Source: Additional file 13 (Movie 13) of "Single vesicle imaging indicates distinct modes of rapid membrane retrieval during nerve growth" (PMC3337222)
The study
The authors briefly label the surface membrane of single, actively extending growth cones of cultured Xenopus laevis embryonic spinal neurons, and use fast confocal imaging to follow where and when membrane is taken up.

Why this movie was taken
It is one of the basic descriptive recordings, with attention to the growth cone central domain. The neuron is untreated, on uncoated glass at 20 to 22°C. The only signal, in greyscale, is FM 5-95, a lipophilic dye much brighter in membrane than in solution. It cannot cross the bilayer; it washes off the surface quickly but stays trapped in internalised compartments. A micropipette 100 µm in front of the leading edge (top arrow, first frame) gives a short focal puff just after that frame. Single panel, one confocal view, 1 frame per second, printed clock (min:s) from -00:01 to 00:26. Scale bar 5 µm. Coloured arrows or arrowheads are the authors' pointers.

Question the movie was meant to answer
After the pulse, what structures in the growth cone carry dye, when does the dye appear in them, and do they change or move over time?

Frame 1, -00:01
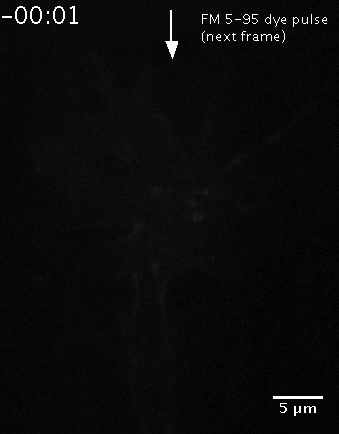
This is the motile tip of a *Xenopus* spinal axon. The axon shaft brings microtubules and organelles forward into a thick central domain, and beyond it lies a thin, actin-rich peripheral domain of lamellipodial veil and filopodia. To advance, a growth cone adds membrane by exocytosis and takes some back by endocytosis, through routes known from other work to range from small coated vesicles to large macropinosome-like vacuoles and tubules. The balance sets surface area and recycles adhesion and guidance receptors. The coming FM 5-95 puff will stain the outer leaflet briefly. Once surface dye washes off, what stays bright should be mostly membrane sealed inside, or still connected to the surface by a space that clears slowly.

Before the pulse, the growth cone is spread, with filopodia fanning forward and sideways from the central domain and the axon trailing behind, all barely above background. The central domain already holds a few brighter spots, one a ring about 1 µm across, as expected of dye in a vacuole's limiting membrane. Where it narrows into the axon, two faint streaks follow the side membranes, but another spot and a streak running back from it lie inside the neck, so a vacuole and a tubule may already be there. These internal structures are probably compartments loaded by earlier dye exposure, or autofluorescent organelles, so they cannot count as new uptake.

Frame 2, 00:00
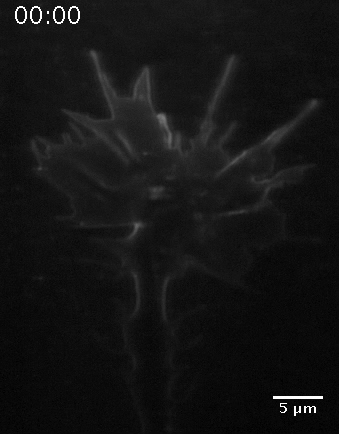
FM 5-95 has reached the growth cone and is inserting into the outer leaflet of its plasma membrane, so within a second filopodia, veil margin and axon sides stand out. The forward processes are brighter than the axon, consistent with dye arriving from the front. The brightest site is a short, thick fold at the leading edge, probably a ruffle or collapsed filopodium where several membrane layers stack. The axon and much of the central domain remain dark inside their outlines, as expected if the confocal plane cuts thick cytoplasm and dye cannot cross the bilayer.

One patch in the front of the central domain is visible, but it sits where a spot existed before the pulse, so new uptake cannot be claimed. It could also be a surface fold or an open invagination.

The spot and streak seen in the middle of the neck before the pulse have not brightened with the surface. The streaks along the neck's sides have, so those were residual dye on the plasma membrane, whereas the middle ones are probably internal compartments that new dye has not yet reached.

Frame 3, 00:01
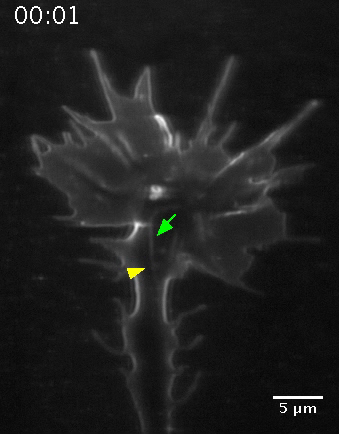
FM 5-95 now coats the growth cone almost completely, back to the axon's side filopodia, and membrane deep in the central domain is also picking up dye. A thin line several micrometres long (arrow) runs along the axon axis toward the neck (arrowhead), with fainter lines beside it. Its front end lies close to a short spur from the bright cleft on the growth cone's flank, so it is probably a narrow infolding of plasma membrane that dye enters from outside. A sealed tubule loaded within a second is less likely, though the edge of the thick central domain could also give such a line. Its appearance dates the staining, not its formation.

The patch at the front of the central domain has brightened and resolves into ring-like lobes. New dye is therefore reaching it, either through an opening to the outside or by very rapid uptake; washout should distinguish these. The growth cone's outline has barely moved, so this interval mostly reports dye access.

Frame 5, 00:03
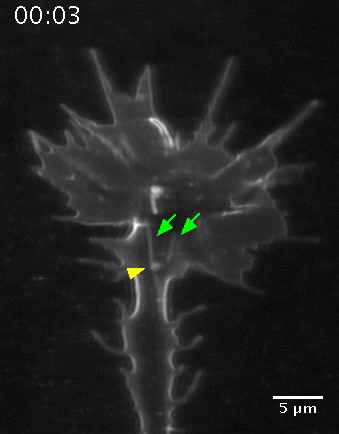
The ring-like compartment at the front of the central domain now extends a tubule toward the axon. Its rear lobe stretches over two successive seconds into a straight tail about 2 µm long, at roughly 0.5 to 1 µm/s. That speed and direction would suit a motor, probably dynein, pulling membrane along a microtubule. Dye filling an existing tubule, or a tubule tilting into focus, could look similar. The growth makes a static surface fold less likely, but an opening to the outside remains possible.

The long line beside the axon axis brightens, reaches farther into the neck and now meets the spur from the flank cleft, which strengthens the infolding reading. A second, fainter line (new arrow) converges with it toward the neck. At the arrowhead, a swelling about 1 µm across takes on dye between 00:01 and 00:03, a second or two behind the plasma membrane. A spot lay at this site before the pulse, so this is probably an existing vacuole receiving new dye, through a narrow opening or from freshly internalised membrane, rather than one forming now; movement into focus is also possible. The plasma membrane is still stained, so none of these structures is yet shown to be sealed.

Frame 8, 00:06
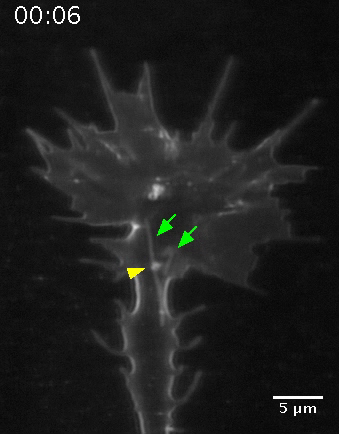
The ring-like compartment at the front of the central domain has pulled its tail back in. Over two seconds the tubule shortens by about 1 µm, first to a knobbed stub, then into a compact cluster whose rear lobe is a ring with a hollow centre. Membrane tension would do this if a motor let go, though the tail could also have tilted out of focus. This reversal favours a mobile vacuole with tubules over dye simply filling a fixed shape. Since 00:03 the whole cluster has dimmed by about a sixth, the same as the surface, so nothing yet shows that it keeps its dye.

The second axial line is also remodelling: its front end draws back by just over 1 µm toward the neck and now looks hooked. The first line persists into the axon, and its link to the flank cleft is less distinct, weakening my infolding reading. The swelling stays beside it at steady brightness.

At the leading edge, the bright fold collapses. It loses about a third of its signal in the second after 00:03, far more than washout takes from the axon membrane, and leaves streaks and a compact spot. The ruffle is probably flattening, and some of its membrane may be pinching into vesicles, which this interval cannot prove.

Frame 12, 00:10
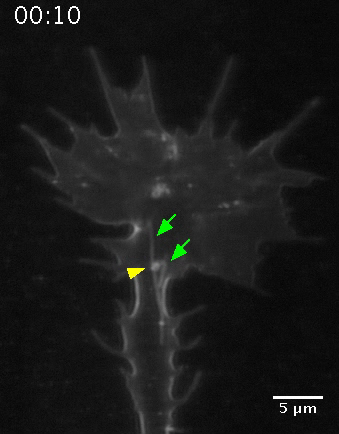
The second axial line now behaves as a discrete tubule travelling into the axon. Its front end (lower arrow) withdraws another 1 µm or so toward the neck, mostly in the first three seconds, while the rear tip of the converging bundle it joins reaches nearly 2 µm farther down the axon. A bright spot on that bundle shifts the same way. If both ends belong to one tubule, dynein on axonal microtubules could pull it rearward at about 0.3 to 0.5 µm/s. A fixed surface fold fits poorly, although an open, flexible invagination remains possible. The first line's front holds its position.

The swelling at the arrowhead stays put and broadens slightly, and the second tubule's hooked tip now lies against it; contact or fusion is unresolved.

The collapsed leading-edge fold and the ridges on the flank opposite the cleft have broken into rows of puncta. Since about 00:07 the brightest of the leading-edge puncta has kept its signal while the surface fades, so the ridges are probably giving rise to small endocytic vesicles. Another punctum, in the peripheral domain, drifts steadily inward at about 0.2 µm/s, probably a carrier moving toward the central domain.

The front vacuole cluster blurs and loses about 40% of its signal, faster than the surface, so it may be releasing dye or drifting out of focus.

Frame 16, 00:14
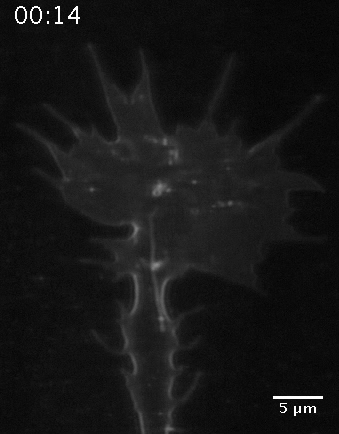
The second axial tubule has collapsed rather than continuing down the axon. The bundle's rear tip advances until 00:11, then springs forward by about 1.5 µm in one second, leaving a short stub beyond its bright spot; it has barely moved since. The hooked front segment fades over the same moment, leaving only a faint thread from the swelling. Membrane tension after loss of motor pull or attachment would explain both, although movement out of focus could mimic the fading. Correction: this reversal weakens my reading of steady rearward transport of one whole tubule.

As that segment fades, the swelling turns from round to wedge-shaped, pointing toward the lost tip. Its core does not brighten, so there is no sign that it absorbed the tubule. By 00:14 a second thread, just over 1 µm long, reaches from it toward the cleft side, so tubules probably attach to it on both sides. The first line's front extends roughly 1 µm and bends toward the front vacuole cluster, still separate from the flank cleft, so it looks more like a dynamic tubule than a static fold.

The cluster sharpens and holds its signal while the surface loses about a quarter, so its earlier blurring was partly focus drift. Since 00:06, however, it has dimmed as much as the surface, so retention is not shown. The peripheral punctum keeps moving inward at about 0.2 µm/s.

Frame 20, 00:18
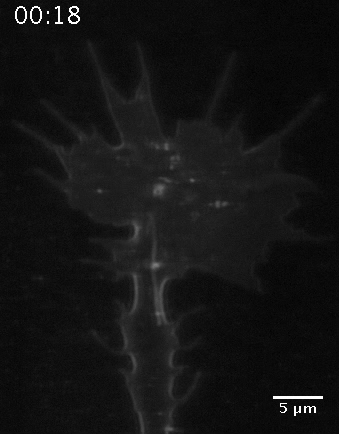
The vacuole cluster at the front of the central domain appears to be shedding a tubule. The small lobe on its forward-outer side stretches into an arm over about three seconds. By 00:18 a curved tubule just over 1 µm long lies beside the ring-shaped body, with a dim gap between them. Motor pulling followed by fission would explain this, but a thin neck below resolution or out of focus could still join them. The cluster has lost over a quarter of its signal since 00:14, at least as much as the surface, so it may still open to the outside or be returning membrane there.

The first axial tubule loses its bent tip, drawing back roughly 0.5 µm, while the swelling rounds up from its wedge and its thread toward the cleft side disappears, as membrane would once a pull is released. The bundle's rear tip also slips forward by about 0.7 µm after 00:16.

The leading-edge puncta drift rearward at about 0.1 µm/s together with the nearby margin, probably carried by retrograde actin flow. The brightest keeps its signal while the axon surface loses a fifth, which favours sealed vesicles over remnants of a surface fold. The peripheral punctum also stays bright and keeps to 0.2 µm/s, nearly twice that speed, so a motor may be helping it inward.

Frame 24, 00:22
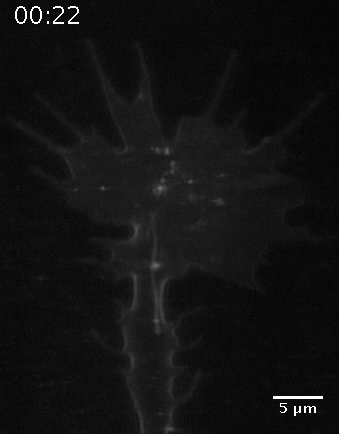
The front vacuole cluster takes back its forward arm instead of releasing it. Within a second the curved tubule collapses into a small round bud against the ring-shaped body, as membrane tension would do once a pull stops. By 00:22 this bud sits slightly ahead, with faint puncta between it and the spots in front. Correction: this weakens my fission reading, although a severed tubule could also round up nearby. The cluster dims by more than a quarter, just as the surface does, which fits an opening to the outside or return of membrane to the surface better than sealed storage.

The axial bundle re-extends down the axon: its rear tip gains almost 1 µm at about 0.2 µm/s and its bright spot follows, while the swelling holds position. A motor has probably re-engaged, making this a reversible tug on anchored membrane.

Leading-edge puncta still drift rearward near 0.1 µm/s, as retrograde flow predicts, and the brightest does not fade, so bleaching does not explain the cluster's loss. The peripheral punctum's inward progress slows to a similar rate, weakening my case for a motor, but a second punctum behind it advances faster, about 1 µm, mostly after 00:20.

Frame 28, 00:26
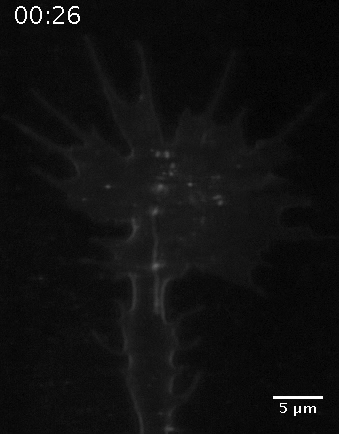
The axial membrane system is being remodelled at both ends. The front of the first tubule swells from a faint tip at 00:22 through an elongated blob to a compact knob just under 1 µm across, dimly joined to the tubule behind. Its signal more than doubles with no new dye outside, so membrane is probably gathering into a vacuole or bud there, although the tip may be tilting into focus. The knob forms before the bundle's rear tip recoils, so recoil did not start it. That tip creeps another 0.3 µm down the axon until 00:24, then springs about 1.5 µm forward in one second and slightly more by 00:26. This second snap-back supports reversible pulling on membrane anchored near the stationary swelling.

The front vacuole's bud shifts about 0.3 µm farther away, then smears into a row of faint spots toward neighbouring puncta. Its identity is lost there, so fission stays open.

Peripheral and leading-edge puncta still move inward. Puncta that had formed by 00:07 are nearly as bright now, while the axon surface has lost about 70% of its stain since then, as expected of sealed vesicles. Since 00:06 the axial tubule and swelling have lost only about 30%, which favours internal or slowly clearing compartments. The front cluster has faded as much as the surface, so it probably exchanges membrane or dye with the outside.

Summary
A growth cone advances by adding membrane and taking some back, and the FM 5-95 pulse made that membrane traffic visible. By 00:01 dye coated the plasma membrane, a vacuole-like cluster at the front of the central domain, and a fine line running toward the axon. The cluster extended a tubule at 00:03 and retracted it by 00:06. It sent out a forward arm at 00:18, which collapsed to a bud by 00:22.

The axial line and its neighbours behaved as dynamic tubules beside a swelling that took on dye between 00:01 and 00:03, where a spot lay before the pulse, and stayed in place. Their rear tip advanced into the axon until 00:11, recoiled about 1.5 µm within a second, re-extended from 00:18 to 00:24 and recoiled again by 00:25, suggesting intermittent motor pull against tension. A knob formed at the first tubule's front by 00:26.

Meanwhile bright surface ridges broke into puncta that moved inward, probably with actin flow and perhaps motors. As the surface stain faded, puncta kept nearly all their dye and the axial tubules most of theirs, but the front cluster faded with the surface.

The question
The movie answers this in good part. Dye marks a vacuole cluster and one axial tubule by 00:01, a second tubule by 00:02 or 00:03, the swelling by 00:03, and peripheral and leading-edge puncta by about 00:06 to 00:10. They do move and change: tubules extend, recoil and form a knob, the vacuole sends out and withdraws arms, and puncta travel inward, as 00:10, 00:18 and 00:26 show. The swelling changes shape but stays put.

Sealing differs between them. From 00:07 to 00:26 measured puncta lost under a fifth of their signal while the axon surface lost about 70%, so they are probably closed vesicles. Since 00:06 the axial tubule and swelling lost only about 30%, which suggests internal or slowly clearing compartments. The front cluster lost as much as the surface, so it is probably open or returning membrane, though focus could contribute.

Two points remain open. The cluster, the swelling and a streak in the neck all have a signal at -00:01, so their formation is not dated. Fission and fusion are not resolved.

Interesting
1. Axial tubules twice extend and recoil while the swelling stays fixed, with short threads reaching from it on both sides at 00:14. It may be a tether, such as a docking site or a neck to the surface. The recoil is clear; the anchor is moderately likely. Imaging labelled microtubules, inhibiting dynein, and adding a membrane-impermeant quencher would test tether and opening.

2. Bright folds at the leading edge and on the side opposite the cleft at 00:01 give way to puncta nearby by 00:10, which keep their dye to 00:26. Collapsing ridges probably seed endocytic vesicles; my confidence is fairly high for uptake, lower for what triggers it. Volume imaging with a pH-sensitive surface probe and rapid acid wash could confirm sealing.

3. The front cluster fades with the surface while nearby puncta do not, so bleaching is an unlikely cause. It may unload or recycle membrane soon after uptake, or never have closed. Confidence is moderate. A fluid-phase tracer loaded with the dye would separate these.

4. Filopodia on the cleft side lengthen by a few micrometres while the veil between them retreats about as far. Membrane and actin may be redistributed locally, or the puff may have disturbed the veil. The shape change is fairly certain, its cause is not. Dye-free puffs with labelled actin would separate these.

